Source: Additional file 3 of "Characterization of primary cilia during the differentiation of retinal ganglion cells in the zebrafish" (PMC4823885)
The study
The authors use live confocal imaging and electron microscopy to follow primary cilia in the embryonic zebrafish retina around the time retinal ganglion cells (RGCs) are generated, and knock down two cilia genes to test what cilia do in retinal development.

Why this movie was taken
It is part of the description of cilia in single living cells, without knockdown. Cells from atoh7:gap-RFP/Arl13b-GFP double transgenic embryos were transplanted into unlabelled wild-type hosts at blastula stage, and the mosaic retinas were filmed from around 30 hours post-fertilization. Magenta (gap-RFP) marks membranes of RGC progenitors and neuroblasts; green (Arl13b-GFP) marks the ciliary axoneme. Each frame is a 3D projection of a confocal stack. Left panel: merge; right panel: green only. Apical is up, basal down. The asterisk marks the cell to follow; pc, primary cilium; ap, tip of the apical process; ax, axon. The clock is in hours:minutes, 00:00 to 04:40; frames appear to be 10 min apart. No scale is given.

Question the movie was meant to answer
Is a primary cilium visible in this cell over time, and where in the cell is it as the cell's shape changes?

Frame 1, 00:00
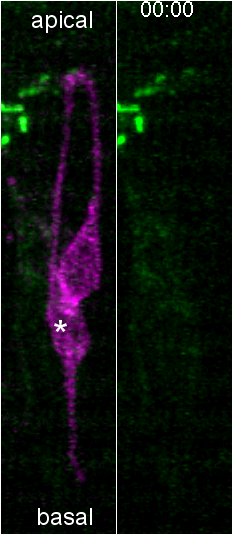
The embryonic zebrafish retina is a pseudostratified neuroepithelium whose progenitors span from the apical surface, facing the pigment epithelium, to the basal lamina. Other work shows that their nuclei move along this axis and divide apically, and that the centrosome sits at the apical tip, where its mother centriole can template a primary cilium. Cells expressing atoh7 can become RGCs: the soma moves basally, the apical process detaches and retracts, and an axon grows basally. The movie asks whether the cilium persists through this change and whether it travels with the apical tip.

Two atoh7-expressing cells are visible, probably sisters from a recent division, though that division was not filmed. Their somata overlap well below the apical surface, and each keeps a thin process whose tip lies beside the other's. The marked cell's soma is the more basal, and a slender process continues toward the basal side, so the cell still looks like an attached bipolar neuroblast. It is too early to call that process an axon.

Arl13b-GFP is at most a faint spot near the paired tips, which could be a short cilium of either cell or background. The bright rods nearby are cilia probably belonging to donor cells that do not express atoh7.

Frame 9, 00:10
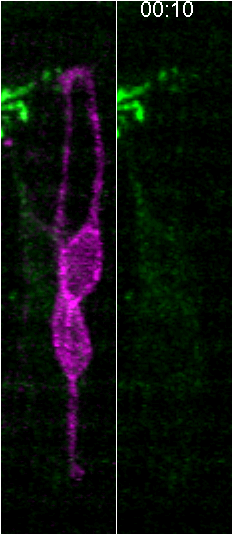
Both cells remain anchored at the apical surface while their cell bodies settle basally along the processes, which fits nuclear movement within an attached neuroblast. The marked soma now sits slightly more basal and is more spindle-shaped. Its sister has gathered the broad taper leading into its apical process into a compact soma, so the two bodies overlap less and meet at a narrow contact. The two apical tips hold their level, so there is no retraction yet.

The marked cell's basal process reaches about the same depth as before, so its shorter visible length reflects the soma's descent. Its end now forms a small knob, which could be a basal endfoot or an early exploratory tip; without extension it is not evidence of an axon.

Faint Arl13b-GFP spots lie beside the paired tips, but none can be assigned to the marked cell. A very short cilium, or one not yet assembled after a recent division, would both fit. Neighbouring donor cilia remain bright, so the reporter is detectable at this apical level.

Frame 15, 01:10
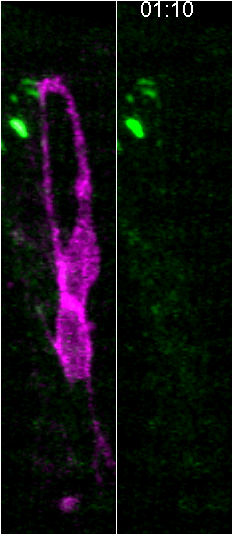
The marked cell is remodelling its basal side while its apical end stays anchored. Its single basal process first bends and puts out a short hooked tip. From about 00:50 thin strands arise from the base of the soma, and by 01:10 the soma ends bluntly, with a very fine process leaving one side and forking at its end. This exploratory behaviour weakens the endfoot reading of the earlier knob and probably reflects actin-driven protrusion before axon outgrowth. With no sustained extension, it is not yet a definite axon. The isolated basal membrane blob has no visible connection to the cell.

Both apical processes still reach the surface, and the marked soma keeps roughly its distance from the tips, so the descent I described at 00:10 has not continued. The sister tapers again into its process and overlaps more with the marked soma.

Short Arl13b-GFP structures now abut the paired tips, compatible with an apical cilium, but their owner remains unclear. At 01:10 a faint speck also lies on the marked cell's thin process below its tip. It is no brighter than a stray speck farther down the process at 00:50, so it cannot yet be called a cilium.

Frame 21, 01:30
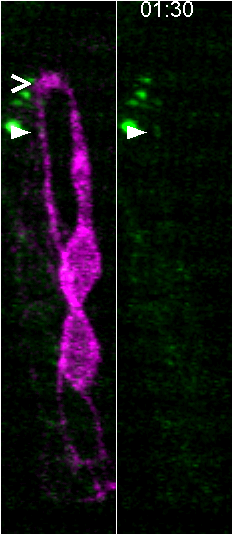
The marked cell now carries a plausible primary cilium below its apical tip. A faint Arl13b-GFP spot marked pc lies on its thin apical process at 01:20, and a dimmer one sits close to the same level at 01:30, while the process tip (ap) stays at the apical surface. My earlier focus on signals beside the tips was therefore probably misplaced. Cilia on the lateral membrane below the apical junctions are known in delaminating cells of other neuroepithelia; here the cilium sits there without tip retraction. The weak signal suggests a short axoneme, but two time points cannot show whether it is growing or moving.

The overlapping somata resolve into two spindles joined at a narrow waist by 01:20, with only slight further descent of the marked soma. Basally, its fine process lengthens by 01:20, and by 01:30 two strands leave the soma and end in small branches, so exploration continues without one clearly dominant axon.

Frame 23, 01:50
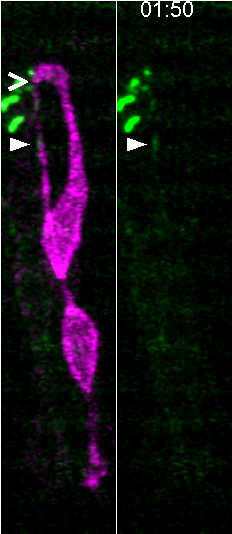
The marked cell is consolidating its basal side into one leading process, a likely nascent axon. Two thin strands persist at 01:40, but by 01:50 the soma tapers into a single thicker process with an irregular, growth-cone-like end. Its reach has not advanced, so this is selection or merging of protrusions rather than outgrowth, probably through microtubules stabilizing one of them.

The cilium appears to shift basally while the apical tip stays attached. The faint Arl13b-GFP spot holds its level until 01:40, then lies farther down the process at 01:50, now as a short streak. The cilium, probably with its basal body, may thus move independently of tip retraction, although a second faint streak nearer the tip makes its identity uncertain.

The somata separate mainly because the sister's moves apically; the marked soma barely moves. The narrow waist I described was therefore probably, at least in part, the marked cell's own apical process passing alongside its sister.

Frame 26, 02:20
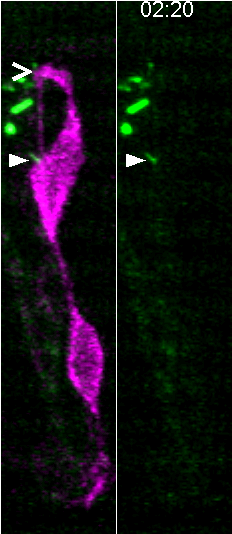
The marked cell's cilium now sits well below an apical tip that is still attached, supporting basal movement of the cilium without tip retraction. The Arl13b-GFP streak shifts back apically at 02:00, then moves basally and by 02:20 is a brighter, slanted rod angled away from the thin apical process. It could be a longer axoneme, or the same one seen more side-on. The second streak nearer the tip is gone by 02:10, easing that earlier doubt, although the rod now overlaps the edge of the sister's soma, so ownership is not certain. The process above it has thinned to a thread, perhaps foreshadowing detachment.

Basally, the likely axon reaches slightly deeper, mostly matching a small descent of the soma. Its end branches sideways at 02:10 and curves by 02:20, like a growth cone turning, perhaps along the basal surface.

The sister's soma keeps moving apically, exposing the marked cell's process between the two bodies; it may be heading to an apical division or taking another fate.

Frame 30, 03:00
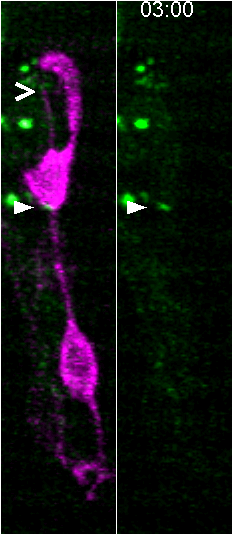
The marked cell has now probably begun withdrawing its apical process, after its cilium had already moved far basally. The process tip stays near the surface until about 02:50, when its uppermost part is barely traceable; by 03:00 a free end lies clearly below the sister's apical end. This fits loss of the apical attachment followed by retraction, probably actomyosin-driven.

The Arl13b-GFP rod keeps descending, from about a third to about half of the way from the apical surface to the marked soma, passing across the sister's soma to its basal edge. It follows the course expected for the marked cell's process, which strengthens its assignment to that cell, though overlap leaves some doubt. A second faint streak crosses the upper process at 02:30, beside donor cilia, but does not last. Because the tip held while the rod moved until 02:50, passive dragging by retraction is unlikely; microtubule motors pulling the basal body are one possibility.

The marked soma barely moves. Its likely axon stays at the same depth while its end branches sideways, growth-cone-like.

The sister compacts and briefly extends a side protrusion at 02:40. Its apical ascent has stalled, weakening my suggestion of an approaching division.

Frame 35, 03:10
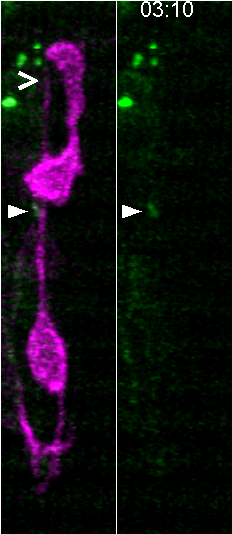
The cilium keeps moving toward the marked cell's soma while the apical process pauses in its withdrawal. The tip lies as far below the sister's apical end as at 03:00, once the upward shift of the tissue is allowed for. Over the same interval the Arl13b-GFP signal moves basally relative to that end and closer to the marked soma. It has now cleared the sister's soma and lies against the marked cell's thin process, which strengthens its assignment to this cell and again argues against passive dragging by retraction. Its dimmer, blunter look may reflect tilt or depth rather than shortening.

Basally, the likely axon gains no clear depth. A strand that was faint at 03:00 is now distinct, rising from the branched end alongside the soma without a visible junction to it. It could be a recurrent branch or a neighbour's process in contact. Membrane signal also concentrates at the base of the likely axon, perhaps as local membrane addition or a fold; one frame cannot tell.

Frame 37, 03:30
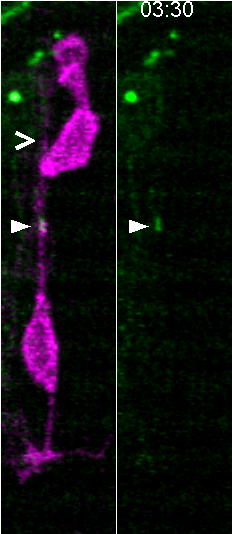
The cilium resumes its descent along the marked cell's process, while retraction of the apical tip is still slow or uncertain. The tip slips slightly by 03:20. By 03:30 the labelled tip position (ap) drops to beside the sister's soma, but a thin membrane trace about as bright as the process ten minutes earlier still runs above that level, so much of the process has probably not yet withdrawn. The Arl13b-GFP rod barely moves at first, then advances toward the marked soma. It now lies on the exposed process, clear of the sister, making its assignment to this cell much firmer. A small contribution from retraction cannot be excluded now, but it cannot explain the earlier descent.

Basally, the likely axon sends a long, fine branch sideways by 03:30 without going deeper, consistent with a growth cone exploring the basal surface. The strand beside the soma persists at 03:20 and fades by 03:30, so it was a withdrawing branch or a neighbour's process leaving the imaged volume.

The sister's soma shifts apically at 03:30 as its apical process bends. One frame cannot tell whether its ascent has resumed, so its fate remains open.

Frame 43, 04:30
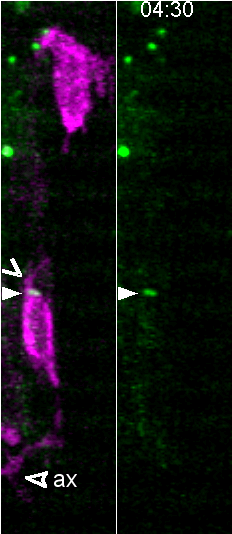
The marked cell completes most of its apical withdrawal and now looks like a young RGC with an axon and a cilium at its apical pole. The process tip drops quickly between 03:40 and 03:50, then keeps descending to just above the soma. The cilium creeps basally until 04:10 while the tip closes in on it. From then the two descend together at a constant separation, and the Arl13b-GFP rod ends at the soma's apical edge, below short membrane tufts. This last step fits the cilium being carried in by the shortening process, unlike its earlier independent descent. The rod turns crosswise at 04:00 and looks like a bright spot at 04:20; it brightens as it appears shorter, so it is probably tilting rather than shrinking.

Basally, the fine side branch is withdrawn by 03:50, and the opposite side consolidates into one axon (ax). It turns sharply, reaches the edge of the view by 04:00, and from 04:20 shows a finer distal stretch bending basally again.

The sister's soma slips back after its shift at 03:30, briefly shows a hooked strand from its apical end at 04:10, and surges to the apical surface between 04:20 and 04:30. In zebrafish retina such brief directed moves precede mitosis [PMC2791877], reviving that possibility, but it has not rounded up.

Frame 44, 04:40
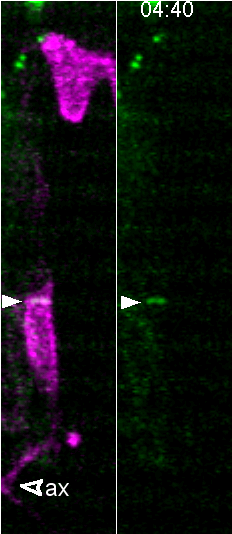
The marked cell finishes as a young RGC: its apical process has shrunk to a short stub, and its cilium remains at the apical pole of the soma. The membrane tufts above the soma are largely resorbed. The Arl13b-GFP rod now lies flat across the apical end and looks longer than at 04:30, but about as long as at its longest during the descent, so this is probably reorientation rather than growth. Its small basal shift is shared by the sister's apical end and is mostly tissue drift. The axon keeps its sharp turn and its fine distal stretch, although its first segment below the soma has become faint, perhaps by leaving the imaged volume. The round membrane body beside it has no visible connection and could be a fragment or a neighbour's process.

The sister loses its thin basal tail and widens along the apical surface, although overlap with a neighbour could explain the sideways arm. A compact Arl13b-GFP spot sits at its apical end, possibly its own cilium. It still has not rounded up. An apical non-RGC fate, such as photoreceptor, is possible, as is division.

Thus a cilium assignable to the marked cell, plausibly from 01:20, persists through retraction, descending before the tip does and ending at the soma.

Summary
Newborn RGCs exchange an apically attached, bipolar neuroepithelial shape for a basal soma with an axon. In this movie the marked cell makes that change while its primary cilium relocates. From 00:00 to 01:10 its soma settles slightly and its basal end begins exploring, with the apical tip anchored. A plausible cilium appears below the tip at 01:20–01:30. From 01:50 to 02:50 it moves basally overall, with a brief reversal at 02:00, while the tip stays near the surface; motors acting on the basal body are a possible cause. The tip is first seen free at about 03:00, drops quickly between 03:40 and 03:50, and closes on the slowly descending cilium by 04:10; both then descend together to the soma by 04:30. Basally, several fine protrusions give way to one likely axon by 01:50, which branches, turns sharply, reaches the edge of the view by 04:00 and shows a second, basal bend from 04:20. The probable sister's soma moves apically instead, first until about 02:30, then after fluctuating with no net ascent, in a surge that reaches the surface by 04:30.

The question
The movie answers this partly at first and clearly later. Before 01:20 no Arl13b-GFP signal can be assigned to the marked cell. At 01:20 a spot stands clearly above background on its apical process, just below the attached tip; at 01:30 it is much fainter. At 02:20 a rod lies well below the tip, but overlap with the sister's soma leaves ownership uncertain. By 03:10–03:30 the rod lies on the exposed process between the somata, and at 04:30–04:40 it sits at the soma's apical pole. A cilium is therefore visible through retraction. Continuity from 01:20 is likely, but 10-min sampling cannot exclude loss and reassembly.

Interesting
1. The cilium descends before the apical tip lets go, so its position may be actively controlled rather than set by retraction. This differs from reports that the zebrafish RGC centrosome stays at the apical tip [PMC3087191], that the Arl13b particle in chick neurons rides at the retracting tip [PMC7252506], and from another cell in this study whose cilium is seen just behind the tip. I am fairly confident, less so before 03:10 because of overlap. Labelling centrioles alongside Arl13b at shorter intervals, then disrupting dynein or microtubules in single cells, would test this.

2. The cell tries several basal protrusions and favours one while still attached apically, so axon selection may not require detachment or a cilium at the soma. Another cell in this study already has an axon while its process and cilium are still at the apical surface. Earlier work found no prolonged multipolar phase in wild-type RGCs [PMC3087191], so the exploration here may be a brief local search. I am moderately confident, since the early process could be a modified endfoot. Following the early axonal marker Kif5c560, and displacing the centrosome, would test this.

3. The two cells diverge: one becomes a likely RGC, while the other returns apically with, at most, a small Arl13b-GFP spot at its apical end. This could mean unequal sister fates or a coming division; in two other movies of this study an atoh7-expressing cell that climbs in this way rounds up apically. I am confident of the movement but not of the kinship or fate. Filming from the preceding division through later fate-marker expression would test both.

